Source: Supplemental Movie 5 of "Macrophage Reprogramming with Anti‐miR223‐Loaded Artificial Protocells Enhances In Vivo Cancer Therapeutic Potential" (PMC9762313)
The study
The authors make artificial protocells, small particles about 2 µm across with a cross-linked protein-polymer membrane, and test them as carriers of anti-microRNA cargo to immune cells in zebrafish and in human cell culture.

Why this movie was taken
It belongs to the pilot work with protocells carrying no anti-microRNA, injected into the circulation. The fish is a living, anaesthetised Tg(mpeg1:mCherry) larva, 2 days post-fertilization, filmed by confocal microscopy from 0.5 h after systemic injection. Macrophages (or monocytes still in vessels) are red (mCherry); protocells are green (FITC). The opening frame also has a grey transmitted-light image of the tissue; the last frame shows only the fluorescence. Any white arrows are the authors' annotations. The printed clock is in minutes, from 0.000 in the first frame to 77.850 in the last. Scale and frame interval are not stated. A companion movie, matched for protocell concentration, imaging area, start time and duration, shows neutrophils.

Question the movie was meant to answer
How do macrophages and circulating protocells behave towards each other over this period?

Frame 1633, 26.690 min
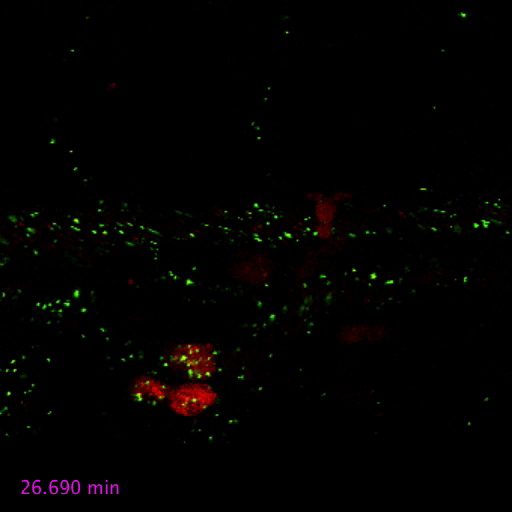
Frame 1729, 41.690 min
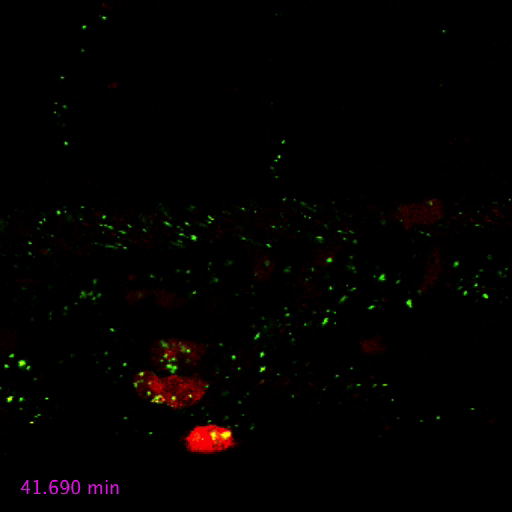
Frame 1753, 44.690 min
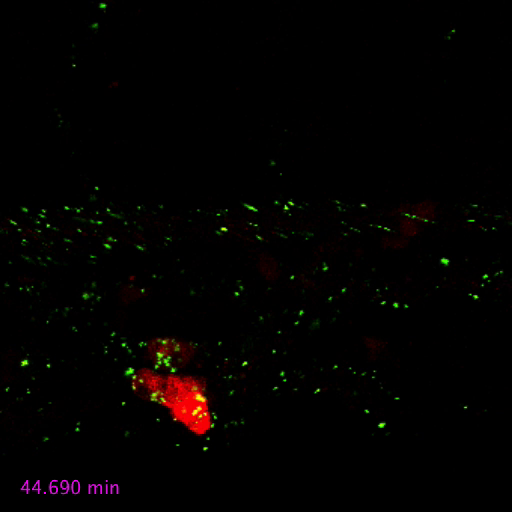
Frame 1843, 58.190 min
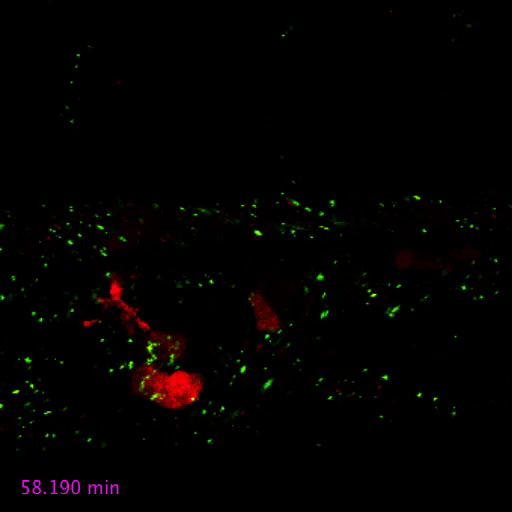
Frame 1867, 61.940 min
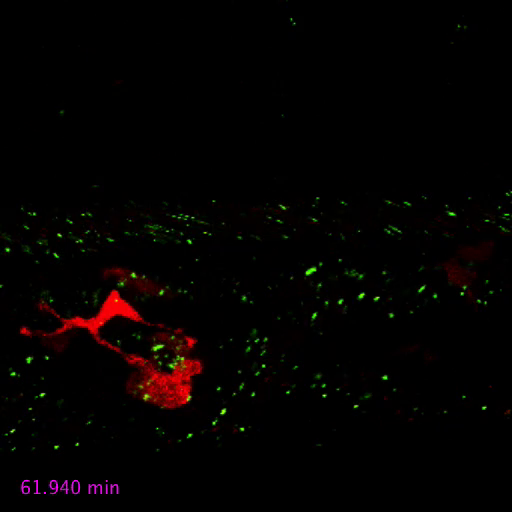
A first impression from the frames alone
The protocell load appears to shift from a fading, loaded macrophage to the brighter neighbour covering it. Seen: at 26.690-37.190 min the upper cell carries most of the cluster's protocells. By 49-58 min its mCherry is much dimmer, yet the protocells on it and at its lower contact remain distinct. Neighbours then press around it. By 75-77.850 min the upper cell is a small dim dome with few dots, while most protocells lie along the contact and over the bright mass below. The notes treat this as rearrangement with no clear transfer at any one step; the slow net shift deserves its own test. Inference: neighbours may be taking cargo from a loaded cell, or clearing a failing one (efferocytosis or trogocytosis), which would pass carrier cargo from one macrophage to another. Alternatives: the bright cell slides over dots still held by the upper cell, the upper cell leaves focus, or fresh captures replace lost dots.

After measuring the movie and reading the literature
Bright macrophage spreads over protocells beside dim neighbour
In one macrophage cluster in one fish, a bright macrophage spreads between about 60 and 67 minutes over protocells that had lain on the underside of a dimmer neighbour, so the load seems to change owner, but the flattened images cannot show whether any protocell was handed over, caught, or merely covered.

Three decisive tests are missing: z-stacks, macrophages in two colours, and a protocell followed from one cell to the other. The third was tried and failed: at 45 s intervals 0 dots could be followed across the main contact. Everything here rests on one event in one cluster.

What is seen is a change of apparent owner. In a fixed contact zone, 14 of 14 readings at frames 1726-1856 had at most half of the green signal over strongly red cell; 19 of 19 from frame 1906 had at least 65%. The change falls at about 60-67 min, not gradually over the whole period. The bright cell's upper edge advances 26 pixels, and red arms flank a dark, dot-rimmed gap before the dots appear inside its outline.

Several measurements weaken the transfer reading. Overlap was already 41-87% at frames 1616-1686, when the upper cell was itself brighter, so it cannot assign ownership. The green centre shifts 10 pixels from a transient position but about 3 from its earlier one, and the dots do not draw together. Green in the zone is not conserved. The upper cap loses green by one measure, but dot area there does not fall by another. Overlap dips to 65-78% around frames 2516-2556, while the bright edge has fallen back, as covering alone would predict.

The fading is also different from that described. The upper cell dims from about 73 and is at 35-46 in 37 of 37 readings from about 41 min onward, some 20 min before the shift. Its dome remains in the last frame, so it was not engulfed whole. In movie S7, red fell 42-72% in 5 of 5 macrophage regions in 20 min, so dimming alone does not indicate death.

Uptake of protocells trapped at the neighbour's underside is narrowly favoured (42%), then overlap in projection (35%; maximum projections), capture from flow (10%), living transfer (10%) and efferocytosis (3%). All mechanisms are inferred. None of 4 other movies clearly repeats it.

I found no handover in the source text or the figures viewed; Figs S4 and S6 were read only as captions. The nearest opened paper reports macrophages eating bead-laden neutrophils in zebrafish, with no shuttling of uncoated beads. Bead gain by cultured macrophages is also known. Only macrophage-to-macrophage passage of protocells in vivo would be new, and it is not shown.

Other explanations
1. Projection overlap only (about 35%): the neighbour slides above or below dots still held by the upper cell. For: larval images are displayed as maximum projections; the edge moved 26 px against a small dot shift; the measures listed against uptake. Against: the dots stay over the bright mass for over 10 min (through 77.85 min) and the centroid drifts ventrally to about 369. Test needed: z-stacks.
2. New capture from flow replacing or adding to the dots (about 10%). For: dot area in the wider band rises late. Against: contact-zone green does not rise.
3. Transfer of internalised cargo from a living cell (about 10%). For: dots overlay the upper cell for over 30 min before. Against: internalisation there and loss from it are both unproven. Test needed: two-colour macrophages and tracked dots.
4. Efferocytosis (about 3%). For: dim, rounded, surrounded cell. Against: red is flat in 37 of 37 late readings and the dome remains in the last frame, so no whole-cell engulfment occurred in the film. Test needed: a death marker.
Dimming: depth, shape or bleaching could each explain it; none was separated. In S7, red fell 42-72% in 5 of 5 fixed regions on macrophages within 20 min, not corrected for cell movement.

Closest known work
Nearest: PMC6746390 (opened). Same: zebrafish larvae, inert particles about 2 µm, 4D imaging, phagocyte exchange; macrophages ate whole bead-laden neutrophils. Differs: neutrophil donors; uncoated beads gave 0 shuttles in 19 experiments; no macrophage-to-macrophage transfer of A. fumigatus was seen there, though it is cited from elsewhere.
PMC6571464 (opened): cultured mouse macrophages gain beads by eating dead bead-loaded macrophages; not in vivo.
PMC4786427 (opened): contact transfer of bacteria between macrophages, beads tested in culture; the authors say free beads probably contribute, the same confound as here. It cites earlier direct bead transfer between macrophages.
PMC10820749 (abstract only): exchange of dying cells from Müller glia to microglia in zebrafish.
PMC9302974 (abstract only): Cryptococcus transfer between macrophages.
Left as new, only if transfer were proved: macrophage-to-macrophage passage of protein-polymer protocells in a living fish.

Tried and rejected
Misplaced kymograph and crop, redone (then 6, 7). A static red bleaching reference failed. Dot tracking and a final co-movement test gave too few or inconsistent tracks. Cap readings at f1696-1716 dropped. Frozen frames at 75.14 min excluded. Withdrawn from my first draft: that the dots converge (spread does not shrink) and that the upper cell ends emptier (dot area does not fall). Also corrected: the 10 px shift is measured from a transient position, and overlap was already high at f1616-1686.

